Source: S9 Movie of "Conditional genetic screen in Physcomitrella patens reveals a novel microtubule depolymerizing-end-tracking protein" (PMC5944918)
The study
The authors screened moss for temperature-sensitive mutants with impaired growth, identified the gene affected in one of them (CLoG1, previously uncharacterized), and study where its protein is found in living cells and what it does.

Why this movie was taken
It is one of several short high-resolution sequences made to look at CLoG1 on individual cortical microtubules. It shows a small area of a living caulonemal cell (the matching figure says subapical) from a stable line in the wild type background. Green is CLoG1-mEGFP, expressed from a constitutive promoter; red is mCherry-alpha-tubulin, which labels microtubules; yellow is overlap. Single panel, laser scanning confocal; both channels were background-subtracted and contrast-normalized, and red was also sharpened and blurred, so the images are noisy and coarse. 77 frames, clock printed from 0.0 to 98.8 s, about 1.3 s apart (calculated from the clock). Scale bar 1 µm.

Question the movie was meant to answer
Where is the CLoG1 signal relative to a single microtubule, and does this change over time as the microtubule's length changes?

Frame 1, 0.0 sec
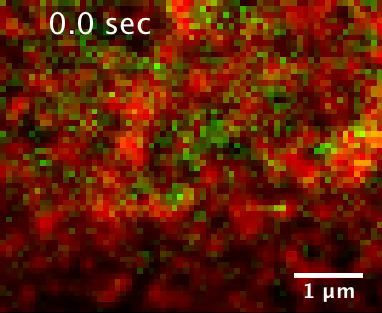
The cell cortex here is a thin layer beneath the plasma membrane of a moss caulonemal cell, an elongated cell of the filamentous protonema. Cortical microtubules in this layer are 25 nm tubes of αβ-tubulin. In plants they typically grow at the plus end by adding GTP-tubulin, then switch to rapid shrinkage (catastrophe) and sometimes recover (rescue), while minus ends are usually slower or stable. Associated proteins bias these switches by binding the lattice, a growing tip or a shrinking tip, so where CLoG1 sits, and when, should hint at its role. In other plant cells growth runs at several µm per minute, or roughly 0.1 µm per frame here, so length changes should be traceable.

At the start, mCherry-tubulin forms patches and short, broken segments over a hazy background, probably a mix of microtubule pieces and free tubulin, and I cannot confidently trace one microtubule or identify its end. CLoG1-mEGFP is weak and scattered. It overlaps tubulin in places, but a loose central group lies where tubulin is low, beside a stronger tubulin patch. That could be unbound protein, CLoG1 on a faint microtubule, or noise. Constitutive expression may also raise the unbound pool. One frame cannot show growth, shrinkage or end preference.

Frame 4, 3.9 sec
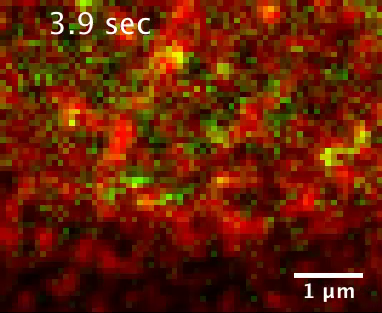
CLoG1 appears to stay locally associated with the cortical array while individual signals fluctuate, and no microtubule has clearly grown or shrunk. The most persistent CLoG1-mEGFP cluster lies at the inner edge of the strong tubulin patch, shifting by only a few tenths of a micrometre over 3.9 s. Freely diffusing protein would normally disperse within a second, so this cluster is probably bound, perhaps to a microtubule or one of its ends, although the patch's outline is too unstable to tell which.

The earlier note was slightly too cautious: mCherry-tubulin repeatedly marks a broken oblique path, plausibly one microtubule or a small bundle. CLoG1 overlaps parts of it, and a second, more changeable group collects near its lower part. That group could reflect binding and release, small movements through the focal plane, or noise. Gaps along the path come and go between frames, so they do not show breakage or catastrophe.

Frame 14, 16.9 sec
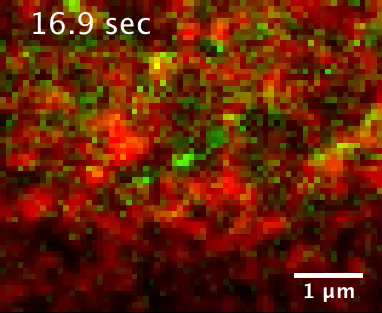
CLoG1 holds onto one stretch of the cortical array for the whole 13 s. The persistent cluster noted earlier now reads as part of a short oblique streak, where CLoG1-mEGFP overlaps or closely flanks mCherry-tubulin out to the edge of the field. This strengthens the case that it is bound to a microtubule or small bundle. Its inner limit, often the brightest part, shifts by only about 0.2 µm, within the flicker, so it may be a paused end or a binding patch on the lattice.

In the central tubulin-poor area, CLoG1 foci flicker but keep returning to a few sites on one straight oblique row, roughly parallel to the streak. The lower site has stayed within about 0.1 µm since the start, an upper one recurs, and a middle one joins by about 13 s, leaving three spaced about 0.5-0.6 µm apart at 16.9 s. Repeated alignment makes chance unlikely, so they may decorate a second, faint microtubule, although tubulin along the row is barely above background.

mCherry-tubulin, judged over several frames, also marks another microtubule that runs in to meet the steep track and is not yet seen to continue convincingly beyond it.

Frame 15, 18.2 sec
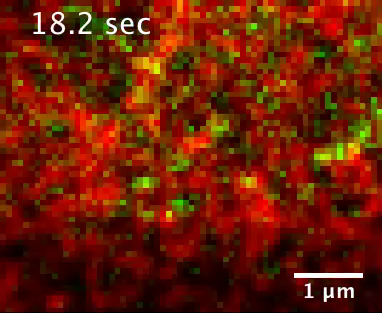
CLoG1 keeps its place along the central line while tubulin appears within it, which favours the idea that these foci decorate a faint microtubule rather than aligning by chance. The lowest CLoG1 focus is almost unmoved, the middle one is dimmer but within about 0.1 µm, and the upper signal has moved or been replaced slightly farther along the same line. A short mCherry-tubulin segment now lies between the middle and upper foci, where CLoG1 had little tubulin beside it 1.3 s ago. Because it appears mid-line rather than extending from an end, a microtubule moving into focus, or noise, is likelier than polymer growth.

On the neighbouring oblique streak, CLoG1 still overlaps or flanks tubulin for about 1 µm, and its inner limit has not measurably moved. That spread fits binding along the lattice at least as well as binding only at a tip, though an end cannot be identified. Neither site shows a convincing length change, so any response to growth or shrinkage remains untested.

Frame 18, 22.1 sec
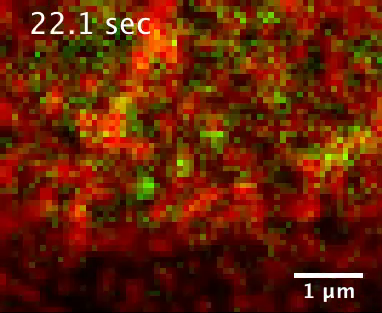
CLoG1 remains bound at both sites, and the central line of foci holds even without the tubulin that seemed to support it. The lowest CLoG1-mEGFP focus fades at 19.5 s, then returns in place and is the brightest of the three by 22.1 s. The middle and upper foci are again within about 0.2 µm of their 18.2 s positions, keeping a spacing near 0.6 µm. That repeatability argues for anchored sites rather than diffusing protein. However, the mCherry-tubulin segment between the upper two did not persist, so I leaned on it too heavily: a faint microtubule remains possible, but so does CLoG1 bound to something else at the cortex.

On the neighbouring streak, CLoG1 and tubulin form a nearly continuous overlapping line at 20.8 s, the clearest sign yet of binding along a lattice. Its ragged inner limit moves no more than the flicker, so there is still no demonstrable growth or shrinkage.

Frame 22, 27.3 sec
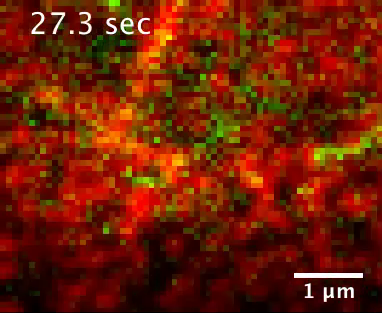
A microtubule or thin bundle is probably growing toward the row of CLoG1 foci and has just reached it. Its mCherry-tubulin now runs past the steep track, and the limit, smoothed over neighbouring frames, advances from about 0.3 µm short of the middle CLoG1 site at 22.1 s to about 0.2 µm past it at 27.3 s. That is near 5 µm per minute, typical of a plant plus end (5.5 ± 2.8 µm per minute in Arabidopsis hypocotyl, PMC8293678). Single frames flicker by about 0.25 µm, which can make the advance look like one jump, and drift into focus is not excluded.

CLoG1 was already at the middle site before this tubulin arrived, so the overlap seen there from 24.7 s is not CLoG1 carried by a growing tip. The site is better read as the place where the newcomer crosses the older row. The three sites persist, dimming and brightening in turn, which probably reflects a few molecules exchanging or simply noise.

CLoG1 also stays bound along the neighbouring streak as a nearly continuous line about 1 µm long, overlapping or flanking tubulin. Its inner limit stays within flicker, so no length change can be claimed there.

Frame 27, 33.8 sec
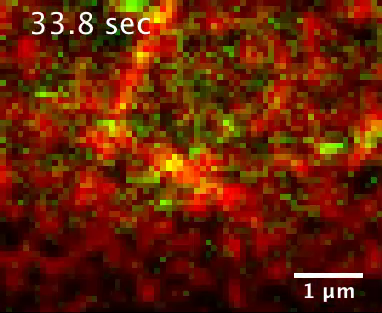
The microtubule or thin bundle has grown through the row of CLoG1 foci and on beyond it. Its mCherry-tubulin limit, smoothed over neighbouring frames, moves from about 0.2 to about 0.9 µm past the middle site between 27.3 and 33.8 s. Single frames lose or overshoot the end, so the rate over this interval is rough, but the advance continues the one seen over the previous 5 s. A microtubule drifting into focus would be less likely to lengthen this progressively, though focus may add to it.

CLoG1 is not concentrated at the advancing limit, so there is no sign of growing-tip tracking. The middle focus stays within about 0.2 µm of the place it occupied before the filament arrived, and it becomes somewhat brighter and steadier. CLoG1 may therefore be gathering where two microtubules cross, or binding the side of the newcomer as well as the older row.

The lower focus broadens and the upper one flickers, both near their earlier positions on the row. On the neighbouring streak, CLoG1 becomes patchier but its inner limit barely moves; tubulin seems to continue inward past it at 32.5 s, which weakens the tip-enrichment reading there.

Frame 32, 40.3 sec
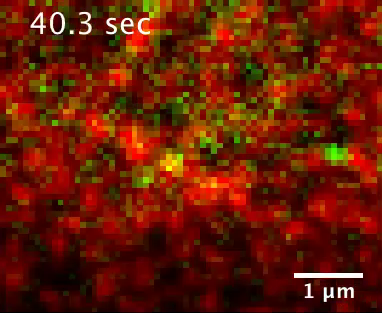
The microtubule or bundle is probably still growing, though slowly or unevenly over these 6.5 s. From frame to frame its mCherry-tubulin limit only flickers about 1.0-1.2 µm beyond the middle CLoG1 focus, but smoothed over neighbouring frames it creeps from about 0.9 to 1.2 µm. The expected advance at this end's earlier pace, about 0.4 µm, is not much larger than the flicker, so a brief pause cannot be excluded. CLoG1 does not gather at the tubulin limit, and the middle focus moves no more than the flicker.

CLoG1 also briefly joins the lower and middle foci into an oblique streak at 37.7 s, crossing the tubulin line. That supports the idea that the foci share a second, faint microtubule, with the middle site at a crossing, although tubulin along it remains weak.

On the neighbouring streak, the outer CLoG1 signal fades by 40.3 s, leaving a compact focus at the former inner limit with tubulin on either side. Local unbinding or a focus change could explain this; no retreating end is visible.

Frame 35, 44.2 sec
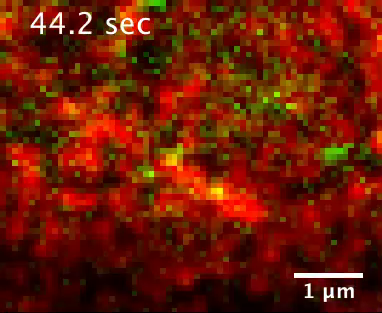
The microtubule at the middle CLoG1 site now stands out as one straight filament or thin bundle, and its far end is still probably growing. At 41.6 and 42.9 s, mCherry-tubulin runs almost unbroken through the site for over 2 µm. The far limit lies about 1.2 µm beyond the middle CLoG1 focus at 40.3 s and about 1.4 µm by 44.2 s. A gain of roughly 0.2 µm in 3.9 s is within the flicker and is not by itself a growth rate, but it continues the advance from the crossing, which has averaged about 4 µm per minute since 22 s.

CLoG1 brightens at a new overlap at 44.2 s, about 0.7 µm beyond the middle focus and well behind the end. Unlike the middle focus, this site does not lie on the oblique row, so it is better evidence that CLoG1 binds the side of this filament. The advancing limit has none, which argues against strong growing-tip tracking. Tubulin behind the middle site breaks up at 44.2 s, but one frame cannot show shrinkage.

On the neighbouring streak, the compact CLoG1 focus dims, then recovers in place with little tubulin beside it, so its partner there is uncertain.

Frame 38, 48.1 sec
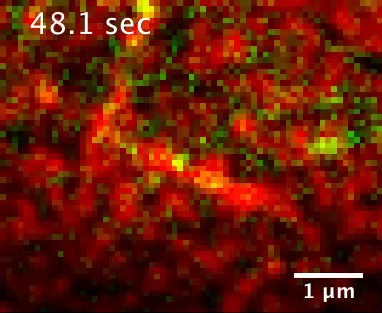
CLoG1 is holding at least two sites on what is now clearly one continuous, slowly lengthening microtubule or thin bundle. At 46.8 s mCherry-tubulin traces it almost unbroken for about 3 µm. The middle CLoG1 focus and the mid-filament one, roughly 0.6-0.7 µm apart, stay on it throughout, each shifting no more than the flicker, although the mid-filament one dims by 48.1 s. The mid-filament site points to lattice binding; the middle site is also where the filament crosses the older row of foci. Tubulin behind the middle site returns by 46.8 s, so its break-up at 44.2 s was not shrinkage.

The far limit moves from about 1.4 to 1.6-1.7 µm beyond the middle focus, close to its long-run pace of about 4 µm per minute. CLoG1 is not enriched there.

The lower focus remains off the filament, in line with the middle and upper sites, which favours the faint second microtubule as its partner. On the neighbouring streak, the compact focus persists and broadens, again with some tubulin overlap.

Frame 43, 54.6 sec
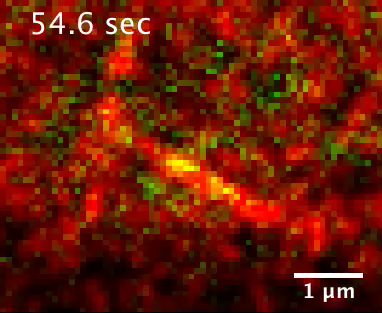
CLoG1 now decorates a longer stretch along the side of the microtubule or thin bundle, without gathering at its far limit. By 53.3 to 54.6 s, the middle and mid-filament CLoG1-mEGFP foci have brightened, almost joining into a line about 1 µm long. Each stays within about 0.2 µm of its earlier place, so either more CLoG1 has bound around existing sites or the filament has come into better focus, as its sharper tubulin signal suggests.

The far limit is hard to place here, lying between about 1.4 and 2.1 µm beyond the middle focus in different frames and near 1.7 µm at 54.6 s. That scatter hides any small advance, but there is no retreat, and the end now lies about 2 µm farther out than at 22 s, which still averages close to 4 µm per minute. Weak CLoG1 reaches the limit only at 49.4 s, too briefly to indicate tip binding.

The lower focus persists off the filament, in place on the oblique row. On the neighbouring streak, CLoG1 overlaps tubulin at 49.4 s but dims after 52.0 s, suggesting partial unbinding or loss of focus.

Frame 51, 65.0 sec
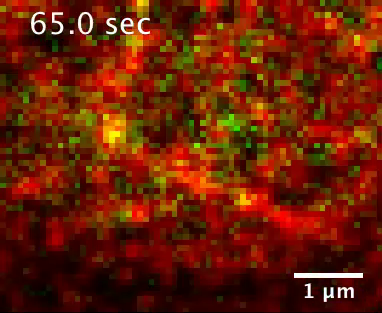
The microtubule or thin bundle completes its growth and then pauses, leaving lattice-bound CLoG1 behind. Its mCherry-tubulin limit, about 1.7 µm beyond the middle CLoG1 focus at 54.6 s, lies near 1.8 µm at 55.9 s, 2.2 µm at 58.5 s and 2.5 µm at 61.1 s, then stays there or slightly short by 65.0 s. From about 22 to 61 s the end advanced nearly 3 µm, a little over 4 µm per minute, plausible for a plant plus end, although drift into focus could contribute and its polarity is not marked.

CLoG1 stays well behind the limit both while it advances and while it is paused, which argues against strong growing-tip tracking. The middle and mid-filament sites remain bright until 59.8 s, then weaken. By 65.0 s a focus lies about 0.3 µm farther along the filament, which could be a CLoG1 patch drifting outward on the lattice or exchange between sites.

From 63.7 s, CLoG1 also brightens where the steep tubulin track crosses this filament, part-way back along it.

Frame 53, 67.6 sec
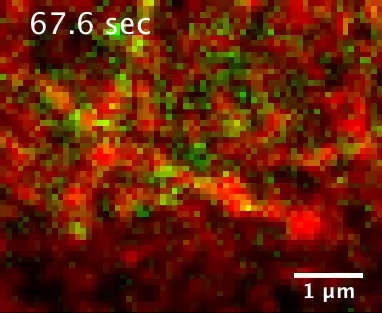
CLoG1 remains distributed along the side of a long, probably paused microtubule or thin bundle. At 66.3 s, mCherry-tubulin links the crossing with the steep track to the far limit in an almost continuous path of roughly 4.5 µm, and continues behind the crossing, although two aligned microtubules could also produce so long a path.

The far limit moves no more than the flicker. Tubulin there condenses into a compact patch by 67.6 s, perhaps a microtubule crossing, a bent end or a focus change, with no sign of shrinkage and little CLoG1. The advanced CLoG1 focus persists in all three frames, about 1 µm behind this limit, supporting lattice binding. At the crossing, CLoG1 changes from one bright focus to a spread signal, then two smaller foci, so exchange or local rearrangement is possible, but noise could do the same.

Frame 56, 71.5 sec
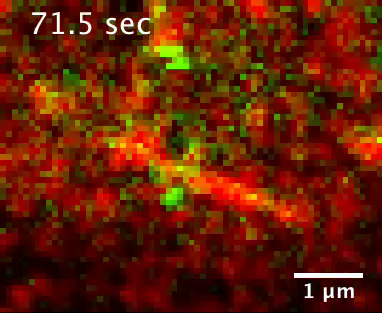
CLoG1 remains on the side of the microtubule or thin bundle, whose far end may be starting to shorten. The mCherry-tubulin limit stays within the flicker through 70.2 s, then sits roughly 0.4 µm farther back at 71.5 s. One such step fits a plant microtubule entering catastrophe, but is little above the flicker, so it could also be an end leaving focus. The compact tubulin patch there spreads and then disappears, which makes a stable crossing unlikely.

CLoG1-mEGFP still overlaps the middle and advanced sites. Weak overlap near the far limit at 71.5 s is too brief to indicate that CLoG1 follows a shrinking tip. A bright focus also lies about 0.3 µm beside the filament from 68.9 to 71.5 s. It is 0.3-0.4 µm from the earlier lower site, which has gone dark, so CLoG1 has moved or bound at a new place, perhaps a neighbouring microtubule.

CLoG1 flares beside the steep tubulin track at 71.5 s in two spots absent just before. A single frame cannot tell binding from noise. On the neighbouring streak, the former inner focus is now nearly dark and CLoG1 shows only at the edge of the field.

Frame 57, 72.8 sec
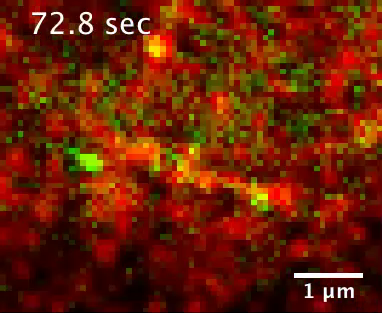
The microtubule's far end is probably shortening, and it is closing in on CLoG1 that was already bound to the lattice. The mCherry-tubulin limit sits about another 0.3 µm farther back, making a second consecutive backward step. From 70.2 s that totals roughly 0.6-0.7 µm in 2.6 s, or about 15 µm per minute, plausible for a plant microtubule after catastrophe. However, the distal stretch also shifts sideways by about 0.2 µm, so movement or loss of focus still competes.

CLoG1-mEGFP brightens within about 0.1 µm of the weak overlap seen at 71.5 s, now roughly 0.4 µm behind the limit. Calling that overlap too brief was premature, but its near-fixed position suggests lattice binding rather than following the end. The middle site retains weaker overlap.

The lower focus disappears, while a bright CLoG1 focus appears beside the filament's rear, over 1 µm away. Separate release and binding, or focus changes, are likelier than transfer.

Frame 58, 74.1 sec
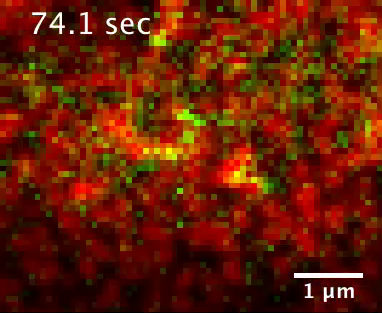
The microtubule's far end is probably still shortening, and CLoG1 now lies at the retreating end itself. The mCherry-tubulin limit sits nearly 0.5 µm farther back, a third consecutive backward step. From 70.2 s that is about 1.1 µm in 3.9 s, near 17 µm per minute, which strengthens the catastrophe reading. The tubulin is also displaced sideways by about 0.2 µm and a gap opens behind the distal patch, so filament movement or focus loss still contributes.

The brightest distal CLoG1-mEGFP overlap has moved inward about 0.4 µm, with a weaker tail reaching the tubulin limit and slightly past it. This weakens my view that CLoG1 there was simply fixed on the lattice: it may be following the shrinking tip, or the end may have reached CLoG1 bound farther back.

Near the middle site, CLoG1 still overlaps about 0.5 µm of tubulin. The bright focus beside the rear is gone, so it gave no evidence of stable binding.

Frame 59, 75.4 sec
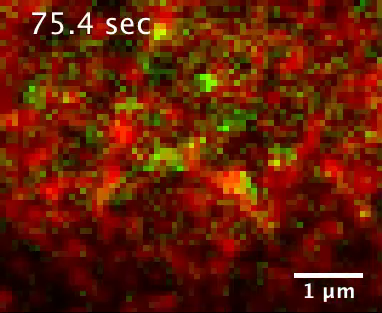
CLoG1 remains at the apparent retreating end of the microtubule or thin bundle, but shortening has slowed or paused. The strong mCherry-tubulin patch ends only about 0.1-0.2 µm farther back, within the flicker, whereas the preceding steps were 0.3-0.5 µm. CLoG1-mEGFP lines this patch's distal edge for about 0.4 µm. End-associated CLoG1 in two successive frames modestly strengthens the end-binding reading, but because the end barely moved, this frame cannot separate following a shrinking tip from lattice-bound CLoG1 that the end has reached.

Weaker tubulin trails about 0.5 µm beyond the patch. This could be a remaining strand of a bundle, another microtubule or the same filament poorly focused, so the last retreat may have been partly overestimated. Tubulin also partly refills the gap behind the patch, arguing that the gap was not a break.

The middle CLoG1 site broadens in place while its local tubulin weakens, consistent with persistent binding there independent of what happens at the far end.

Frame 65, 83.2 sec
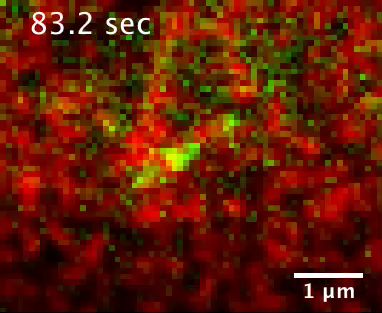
CLoG1 now appears to travel with the shrinking end of the microtubule, the strongest sign so far that its position responds to length change. From 76.7 to 80.6 s, a compact CLoG1-mEGFP focus caps the mCherry-tubulin limit in every frame as both retreat in steps of about 0.15-0.2 µm, roughly 7 µm per minute. Repeated movement favours shrinking-tip association over one fixed lattice patch, though an end collecting or successively reaching lattice-bound CLoG1 could look similar. In Arabidopsis, the kinase NEK6 also sits on the lattice and at shrinking but mostly not growing ends (PMC5552743), so such behaviour has a precedent.

By 80.6 s only about 0.5 µm of strong tubulin separates the capping focus from CLoG1 near the middle site. By 81.9 s that distal tubulin is gone and one focus, clearly brighter than before, lies where the filament crossed the older row of foci. The end has probably reached CLoG1 held there and gathered some of it. At 83.2 s CLoG1 spreads into an oblique streak along that row, supporting the idea of a second, crossing microtubule, though tubulin on it is patchy. Whether CLoG1 slows shrinkage remains a guess.

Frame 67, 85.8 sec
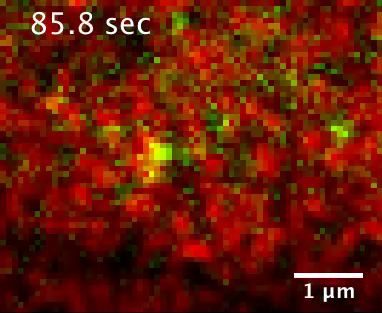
CLoG1 stays at the distal edge of the remaining microtubule or thin bundle and is still moving rearward through the former middle site. The bright CLoG1-mEGFP focus caps the mCherry-tubulin and shifts by about 0.25 µm over 2.6 s, roughly 6 µm per minute, close to the 7 µm per minute of the preceding retreat. The difference is within the flicker, so these frames show no pause. Tubulin patches reappear farther out but do not join into a filament or carry CLoG1, so there is no sign of rescue.

The oblique CLoG1 streak breaks up: its outer part separates at 84.5 s and fades by 85.8 s, while the remainder becomes a compact focus with a short tail along the tubulin edge. The focus keeps the brightness it gained at the crossing as it leaves, which suggests that the end carries off part of the CLoG1 gathered there. If CLoG1 were locking the end in place at this site, the end should have stopped here, and it does not visibly do so.

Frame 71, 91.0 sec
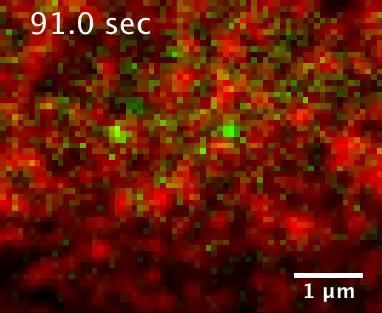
CLoG1 keeps travelling with the shrinking end of the microtubule or thin bundle at a steady pace. The bright CLoG1-mEGFP focus moves rearward in every frame, by about 0.15-0.2 µm per step, covering nearly 0.7 µm in 5.2 s. That is about 8 µm per minute, close to the earlier retreat. At 89.7 s it sits near the distal end of an mCherry-tubulin path running rearward, although neighbouring tubulin blurs that limit and the path is faint by 91.0 s.

The focus passes well behind the former middle site, weakening the idea that CLoG1 stabilizes the end there. It also becomes smaller and dimmer after 88.4 s, so the end is not simply accumulating lattice-bound CLoG1; loss roughly keeping pace with capture, or handover between successive sites, remains possible.

Two other CLoG1 foci lie obliquely beyond the retreating end at 88.4-89.7 s, and the farther stays put to 91.0 s. Both lie on the oblique row seen since the start, so they probably mark the microtubule that the shrinking filament had crossed.

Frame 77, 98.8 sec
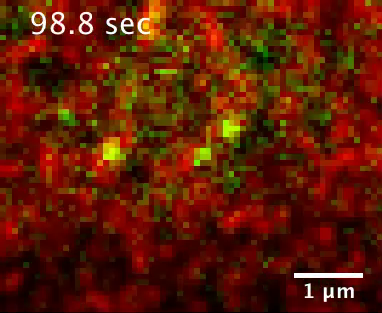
CLoG1 follows the probable shrinking end for one more step, then that end can no longer be traced. The CLoG1-mEGFP focus, bright again, moves rearward by almost 0.3 µm at 92.3 s, matching or slightly exceeding its last pace, and is gone by 93.6 s. Only a weaker focus remains about 0.5 µm farther back, where faint CLoG1 was already present, and it stays within about 0.1 µm to 98.8 s. CLoG1 may have unbound as the polymer ran out, joined that site or left focus; without a clear tubulin limit, complete depolymerization is unproven.

A new focus overlapping tubulin appears at 96.2 s close to the former filament's path and shifts by about 0.3 and then 0.2 µm, sideways off it. At that pace it may mark another shrinking end, but three frames cannot show this. The farther oblique focus stays put throughout, and the nearer one reappears at 97.5 s about 0.5 µm from it, with patchy tubulin between. The row has now outlasted the filament that crossed it, supporting stable CLoG1 binding to a separate microtubule.

Overall, this movie shows lattice binding, no lasting growing-tip enrichment, and CLoG1 that moves with the probable shrinking end for about 20 s; whether it alters shrinkage remains untested.

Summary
CLoG1 sits in patches on cortical microtubules, is absent from a growing end, and becomes concentrated at the same end when it shrinks. A microtubule (or thin bundle) grew past a steep track from about 18-22 s, crossed an older oblique row of CLoG1 foci at about 25 s, and lengthened until about 61 s. Its mCherry-tubulin limit advanced roughly 3 µm at a little over 4 µm per minute, typical of plant plus ends (5.5 ± 2.8 µm per minute in Arabidopsis, PMC8293678), though its polarity is not marked. CLoG1 stayed behind the limit throughout. After a pause, the end retreated from about 70 s, consistent with catastrophe. CLoG1 lay at this end by 74.1 s, and a focus moved back with it at a nearly steady 8 µm per minute to 92.3 s. The focus was gone at 93.6 s, when no tubulin end could be followed, so complete depolymerization is unproven. The oblique row persisted to the end, probably on a second microtubule with only faint tubulin signal.

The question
The movie largely answers it. CLoG1 lies in patches along the lattice, best seen at the mid-filament site from 44 s; the brighter middle site was occupied before the filament arrived and is probably a crossing. During growth and pause (about 22 to 70 s) the end carries no lasting CLoG1. During shrinkage a CLoG1 focus sits at the end and moves back with it for about 2.5 µm (72.8 to 92.3 s, clearest against tubulin from 76.7 to 80.6 s; later the tubulin limit is harder to see). Such steady travel is hard to explain by fixed patches alone, although the end could collect CLoG1 as it goes. A companion sequence from the same study shows the same pattern on another microtubule. Expression is constitutive, and nothing here shows whether CLoG1 alters shrinkage.

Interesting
1. Tubulin retreat looked fast at first, about 17 µm per minute from 70.2 to 74.1 s, close to the Arabidopsis mean of 16 (PMC8293678), then 7 to 8 µm per minute with CLoG1 at the end. CLoG1 might slow shrinkage, but confidence is low because sideways movement or focus loss could inflate the first rate. Compare shrinkage rates and rescues in wild type and the mutant, and with purified CLoG1 on dynamic microtubules.

2. The travelling focus brightened about one and a half times at 81.9 s, when the end reached the crossing with the CLoG1 row, stayed bright to 88.4 s, then fell and partly recovered by 92.3 s. The end may gather CLoG1 from the lattice and the crossing and lose it again, rather than only accumulate it. Confidence is moderate: the signal is clipped at its brightest and defocus also dims it. Single-molecule imaging or bleaching the end focus would test turnover.

3. The oblique row of CLoG1 foci, about 0.5-0.6 µm apart, kept its line for nearly 100 s with very little tubulin signal, and one site strengthened after a second microtubule crossed it. It could be a faint or deeper microtubule rich in CLoG1, and crossings could favour binding. In Arabidopsis, NEK6 also labels intersections and shrinking ends and tends to destabilize microtubules (PMC5552743), so end-binding alone does not predict whether CLoG1 stabilizes or destabilizes. I am confident of the row's persistence, not of its cause. Test with native-level tagging and faster TIRF-type imaging.

